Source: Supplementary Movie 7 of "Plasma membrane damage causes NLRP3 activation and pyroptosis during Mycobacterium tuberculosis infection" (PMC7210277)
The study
The authors use live single-cell imaging of human macrophages to study how Mycobacterium tuberculosis and other triggers act on the NLRP3 inflammasome and on cell survival.

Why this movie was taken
It is a comparison without bacteria. THP-1 macrophages (a human monocytic line, differentiated with PMA) were treated with LPS and nigericin, a potassium ionophore used as a standard NLRP3 activator. These cells are not gasdermin D knockdown; a companion movie shows knockdown cells. Green is ASC-mNeonGreen, the tagged inflammasome adaptor protein, and shows where ASC is. Red is TMRE, a dye that accumulates in mitochondria in proportion to their membrane potential. No cell-death dye is mentioned for this movie. Confocal time-lapse, one merged panel, 41 frames, about 20 s apart. The printed clock runs from 0.00 to 13.20 min (the last value could also mean 13 min 20 s); what time zero corresponds to is not stated. Scale bar 10 µm.

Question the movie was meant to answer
How do the ASC distribution and the TMRE signal behave over time in treated cells, and how do the two relate in time?

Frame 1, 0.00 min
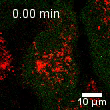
These macrophages have not visibly assembled an inflammasome yet, and their mitochondria are still energised. ASC-mNeonGreen is spread faintly through the central cell and its right-hand neighbour, as expected of soluble adaptor. The one tiny bright point in that neighbour is too small to call a speck and could be noise. TMRE, a cation drawn into the matrix by the inside-negative membrane potential, marks granular and short thread-like mitochondria, densest in a cluster near a TMRE-poor area. ASC fills that area as evenly as the rest of the cell, so it could be the nucleus or simply cytoplasm without mitochondria.

From other work, LPS primes macrophages by raising NLRP3 and pro-IL-1β, and nigericin then exchanges potassium for protons, so potassium leaves the cell. NLRP3 responds by oligomerising and nucleating ASC, which polymerises within minutes into usually one micrometre-sized speck that activates caspase-1. Caspase-1 cleaves gasdermin D, whose N-terminal fragment forms pores in the plasma membrane and can also damage mitochondria.

Gasdermin D is present here, so the movie can show whether depolarisation precedes, accompanies or follows ASC condensation. Nigericin could also alter TMRE directly, by exchanging ions across the inner membrane or changing the plasma membrane potential, so TMRE loss alone would not identify gasdermin as the cause. Since time zero is undefined, this may not be an untreated baseline.

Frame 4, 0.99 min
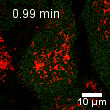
The macrophages remain in the pre-assembly state over this minute: ASC-mNeonGreen stays dispersed, with no focus that persists or grows in any cell in view, and the mitochondria hold their potential. The bright point in the right-hand neighbour was gone by the next time point, so it was not a growing speck and was most likely noise.

TMRE-loaded mitochondria of the central cell shift position and regroup slightly, but the dense cluster near the TMRE-poor area persists and the signal does not drop across the cell. This is probably ordinary mitochondrial movement, some of it in and out of the thin confocal section. If nigericin is already acting, its ionic effects have not measurably collapsed the potential here, though upstream potassium loss and NLRP3 activation could be under way unseen.

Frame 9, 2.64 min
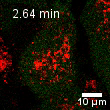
The macrophages still have no visible inflammasome at 2.64 min. ASC-mNeonGreen stays dispersed through the central cell and its right-hand neighbour, with no focus that persists or draws in the surrounding pool. Once a seed forms, ASC polymerisation is fast and self-propagating, so this even distribution suggests that nucleation has not yet happened in the imaged plane. Potassium loss and NLRP3 assembly could still be advancing unseen.

Mitochondria keep enough membrane potential to hold TMRE. The two dense clusters of the central cell persist, and the neighbours' mitochondria also remain loaded. Between the clusters, a thread-like mitochondrion appears to swing from one orientation to another before becoming hard to follow, consistent with continued movement of the network. Scattered mitochondria farther out look a little dimmer at the end, but no more than they flicker between time points, so this is not evidence of depolarisation.

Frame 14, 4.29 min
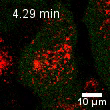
The macrophages still show no ASC assembly at 4.29 min, and their mitochondria remain energised. ASC-mNeonGreen stays dispersed in the central cell and its right-hand neighbour. A pinpoint in that neighbour at 3.96 min is gone by 4.29 min, whereas a true speck should persist and deplete the surrounding pool, so this was probably noise.

The central cell's two dense mitochondrial clusters keep their TMRE. Scattered mitochondria around them are as bright as before or slightly brighter, so the faint peripheral dimming noted earlier was not the start of depolarisation. Mitochondria between and above the clusters look more punctate, and the short column above the right-hand cluster breaks up. This could be fragmentation under ionic stress, but movement through the focal plane would look the same at this resolution.

The right-hand neighbour's edge draws back by perhaps 1–2 µm, widening the gap between the cells. This is probably ordinary edge movement, though an early volume change from ion loss is possible.

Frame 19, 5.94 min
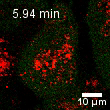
The macrophages still have not nucleated a visible ASC speck by 5.94 min, and their mitochondria stay polarised. ASC-mNeonGreen remains dispersed in the central cell and its right-hand neighbour. A pinpoint beside the central cell's right-hand mitochondrial cluster at 4.62 min is gone one time point later without any loss of the diffuse pool, so it was probably noise rather than a seed.

Both dense clusters keep their TMRE. Between them, mitochondria gather into a short, bright rod that persists from about 5.3 min, with clearer TMRE-poor spaces around it. This is probably regrouping or movement into focus, and it gives no support to the progressive fragmentation considered earlier. Scattered mitochondria below the clusters vary in brightness without a sustained fall.

The right-hand neighbour's upper edge draws back slightly further, losing its small bulge toward the central cell. Neither cell shows obvious swelling or loss of its ASC pool, so there is no sign yet of pyroptotic lysis.

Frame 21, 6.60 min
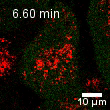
The macrophages are still in the pre-assembly state at 6.60 min: ASC-mNeonGreen stays dispersed in the central cell and its right-hand neighbour, and neither pool drains into a focus. The central cell's mitochondria keep their TMRE in both dense clusters, so any ionic effect of nigericin has still not collapsed their potential.

The bright mitochondrial rod between the clusters looks longer and thinner at 6.27 min, then becomes a looser, granular group without losing its signal overall. This is probably continued regrouping or a change of focus, and fission cannot be resolved here. The right-hand neighbour loses much of its visible mitochondrial arc at 6.60 min, but other mitochondria at its border stay loaded. Because all the cells shift slightly the same way, some of that arc may simply have left the field, so this is not yet depolarisation.

The central cell's upper margin moves slightly toward the gap and its opposite edge draws in, more like small displacement than pyroptotic swelling.

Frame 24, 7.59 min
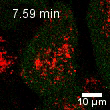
The macrophages still have no visible ASC speck at 7.59 min, and their mitochondria remain polarised. A faint, slightly brighter patch of ASC-mNeonGreen appears near the central cell's left margin in this frame, but it is diffuse, seen only once, and the surrounding pool is not depleted. It is probably noise or slightly thicker cytoplasm, though it is worth checking whether it persists.

Both dense mitochondrial clusters of the central cell hold their TMRE. The rod between them becomes distinct again by 6.93 min, then loosens by 7.59 min, so its granular look at 6.60 min was not lasting fragmentation. The right-hand neighbour's mitochondrial arc returns at its border, which supports a shift of the cells relative to the field, rather than depolarisation, as the reason it vanished. Mitochondria in the small group at the lower end of the gap look dimmer and ring-like, probably from a change of focus, although local loss of potential cannot be excluded.

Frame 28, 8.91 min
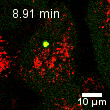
The central macrophage has now nucleated its inflammasome. A barely visible ASC focus at 7.92 min becomes a bright speck by 8.25 min and keeps growing to about 3 µm across by 8.91 min, though saturation may exaggerate its width. The cell's diffuse ASC-mNeonGreen has fallen by about 30% by 8.91 min, while the right-hand neighbour keeps its pool. This is the expected pattern if one seed captures soluble ASC faster than others can form, concentrating sites for caspase-1 activation. The speck lies inside the TMRE-poor area beside the mitochondria, and the ASC next to it thins early, so in this plane that area is probably cytoplasm rather than nucleus. The speck's apparent TMRE signal is probably bleed-through from very bright ASC.

The patch noted at the left margin at 7.59 min was not the seed, which formed about 7 µm away.

The central cell's mitochondria still hold TMRE in both clusters. Its total TMRE has drifted only about a tenth below its starting level, and the right-hand cluster looks looser but no dimmer than before. Here, therefore, ASC assembly began without a prior mitochondrial collapse, although a slight early depolarisation cannot be excluded. Any caspase-1 or gasdermin D activity downstream is not yet visible.

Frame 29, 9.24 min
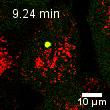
The central macrophage is still building its inflammasome from a large soluble reserve. Its single speck stays about 3 µm across, but its centre is saturated, so width no longer reports how much ASC packs into it. The diffuse ASC-mNeonGreen is the better guide: it falls from about 70% to 60% of its starting level in these 20 s, so recruitment has not visibly slowed. No second focus appears, as expected if one seed outcompetes any other. In other work a speck takes up all cytosolic ASC in under 3 min (PMC4917984), so partial depletion 1.3 min after the focus appeared is reasonable. The right-hand neighbour still keeps its ASC dispersed, so nucleation remains an individual-cell event despite shared exposure to nigericin.

The speck shifts about 1 µm together with the left-hand mitochondrial cluster, so the cell as a whole has probably moved slightly.

Mitochondria still hold TMRE. The left-hand cluster and the rod between the clusters stay bright, while the right-hand cluster loosens further into separate bright granules. This could be early fragmentation or a focus change, but not a general loss of potential. Any caspase-1 and gasdermin D activity has not yet depolarised the network or visibly swollen the cell.

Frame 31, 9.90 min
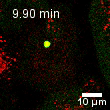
The central macrophage's mitochondria lose their membrane potential, within 2 min of its ASC focus first being seen. The failure has probably begun by 9.57 min: the brightest mitochondria dim and haze rises between them, while total TMRE hardly changes, as if dye were passing from matrix to cytosol. By 9.90 min the clusters and rod are gone and the cell's total TMRE is down to about a third, so some dye has probably already left the cell. The speck stays sharp and neighbouring mitochondria remain loaded, so focus loss or bleaching does not explain the drop. A few bright granules beyond the speck could be surviving mitochondria or part of an overlapping cell.

The diffuse ASC-mNeonGreen drains fastest over the same 40 s, from about 60% to 25% of its starting level. Recruitment to the speck would do this, and protein leakage may add to it; the two cannot be separated here.

Collapse across the whole network suggests a shared trigger. Caspase-1 activated at the speck has probably opened gasdermin D pores, which could depolarise the plasma membrane, admit calcium or damage mitochondria directly. In mouse macrophages given a different trigger, the related dye TMRM began to fall within a minute of membrane permeabilisation, even when lysis was blocked (PMC5682879). Neighbours without a speck keep TMRE, arguing against a uniform nigericin effect. Lysis is not evident.

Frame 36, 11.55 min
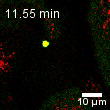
The central macrophage does not recover its mitochondrial potential, and it now loses the dispersed TMRE too: the haze is much weaker by 10.23 min and close to background by about 10.9 min. Rapid clearance of dye is expected if the plasma membrane has also depolarised or become leaky, since its potential normally helps hold TMRE in the cytosol. Gasdermin D pores, perhaps progressing to rupture, would explain this, but no death dye tests it.

The diffuse ASC-mNeonGreen, already down to a quarter, falls to a few per cent of its starting level while the speck stays about the same size. This tail continues the decline that began with the speck, and saturation hides any further packing. In the companion movie a gasdermin D knockdown cell also drains its cytosolic ASC within about 2–3 min of forming a speck, while keeping TMRE. Recruitment alone could therefore account for much of the loss here, and leakage is possible but not shown.

The polymerised speck persists, drifting only about 1 µm. Granules beyond it keep TMRE within a patch that retains diffuse ASC, so they probably belong to an overlapping neighbour rather than being survivors. All neighbours stay speck-free and those with visible ASC keep it dispersed. The left-hand neighbour's TMRE falls by about half, gradually rather than in one step, and the lower neighbour's is also weaker than before the collapse. This could be slow depolarisation under nigericin or movement out of the section; the right-hand neighbour shows no such fall.

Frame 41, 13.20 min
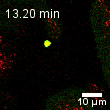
The central macrophage has reached a stable end state: its mitochondria have not regained potential more than 3 min after collapse, and its last diffuse ASC-mNeonGreen has faded to background. Lasting loss fits irreversible damage, probably through gasdermin D pores, rather than a transient depolarisation, though without a death dye the movie does not establish when or whether the membrane ruptured. The ASC speck persists at about the same size, as expected of a stable polymer that outlasts the soluble pool.

The lobe beyond the speck keeps both TMRE granules and diffuse ASC, strengthening its assignment to a neighbour. The other neighbours remain speck-free. The left-hand and lower neighbours do not regain the TMRE they lost and dim slightly further, but both still hold it in granular mitochondria. Their slow, partial decline differs from the central cell's abrupt collapse and has no speck before it, so a weak direct effect of nigericin, bleaching or a focus change is possible.

In this one cell, therefore, the ASC speck formed first and began to drain the soluble pool, TMRE collapsed within 2 min while that drainage was well advanced, and the released dye and the last soluble ASC then disappeared. That order supports mitochondrial failure downstream of inflammasome assembly. The gasdermin D knockdown cell of the companion movie keeps TMRE for about 12 min after its speck forms, which supports gasdermin dependence, with one speck-forming cell in each movie.

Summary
Nigericin drives potassium out of LPS-primed macrophages. From other work, NLRP3 senses this and seeds ASC polymerisation, and the resulting speck activates caspase-1, which cleaves gasdermin D into membrane pores. For the first 7.59 min, no macrophage in view formed a lasting speck, and mitochondria moved about but held TMRE, with at most a 10% downward drift in the central cell. There, an ASC focus appeared at 7.92 min, was bright by 8.25 min and reached about 3 µm (possibly exaggerated by saturation) by 8.91 min. The cell's soluble ASC drained steadily, to about 60% at 9.24 min, 40% at 9.57 min and 25% at 9.90 min. Mitochondria began releasing dye by 9.57 min and had lost almost all of it by 9.90 min. The released dye faded by about 10.9 min and the last soluble ASC by about 12 min. The speck persisted to 13.20 min, with no mitochondrial recovery. Neighbours stayed speck-free and kept TMRE-loaded mitochondria, and those with visible ASC kept it dispersed, although two of them dimmed gradually in TMRE after about 9.6 min.

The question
ASC changes from dispersed to a single stable speck, and TMRE then collapses abruptly. The focus appears at 7.92 min and the collapse runs from about 9.57 to 9.90 min, a lag of nearly 2 min. The 7.59 and 9.24 min frames show energised mitochondria before and after speck formation; 9.90 min shows the collapse and 13.20 min its permanence within the movie. The movie answers the order clearly for one cell, but only partly for the population. Order alone does not prove cause. Speck-free neighbours show no abrupt collapse, which argues against a uniform nigericin effect. In the companion movie a gasdermin D knockdown cell forms a speck and keeps TMRE for about 12 min afterwards, which supports gasdermin dependence, again from one speck-forming cell. An undefined time zero prevents timing from nigericin addition.

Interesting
First, the central cell loses about three quarters of its soluble ASC by the time TMRE has collapsed, and the rest fades smoothly. The knockdown cell also drains its cytosolic ASC without losing TMRE, so most of this loss is probably recruitment into the speck, and ASC fading cannot be read as membrane leakage. I am confident of the timing, less so of how much leaks. An impermeant DNA dye and a free cytosolic fluorescent protein that does not join the speck would separate the two.

Second, the right-hand mitochondrial cluster loosens into granules during the lag, and haze appears between the mitochondria about 20 s before the full collapse. The haze probably marks the start of dye release. The loosening could be early fragmentation, but focus change is a real alternative, so confidence there is low. Fast z-stacks with calcium and voltage reporters and a potential-independent matrix marker, with and without caspase-1 inhibition, would test it.

Third, only one of several macrophages forms a speck, and two speck-free neighbours lose TMRE slowly, by roughly 40–60%, late in the movie. Cells may differ in priming, potassium loss or ASC and NLRP3 levels, or simply in the chance of nucleation. The slow dimming may be a direct nigericin effect, bleaching or movement out of the section. Longer imaging of many cells with potassium and NLRP3 reporters, and a control without nigericin, would separate these.

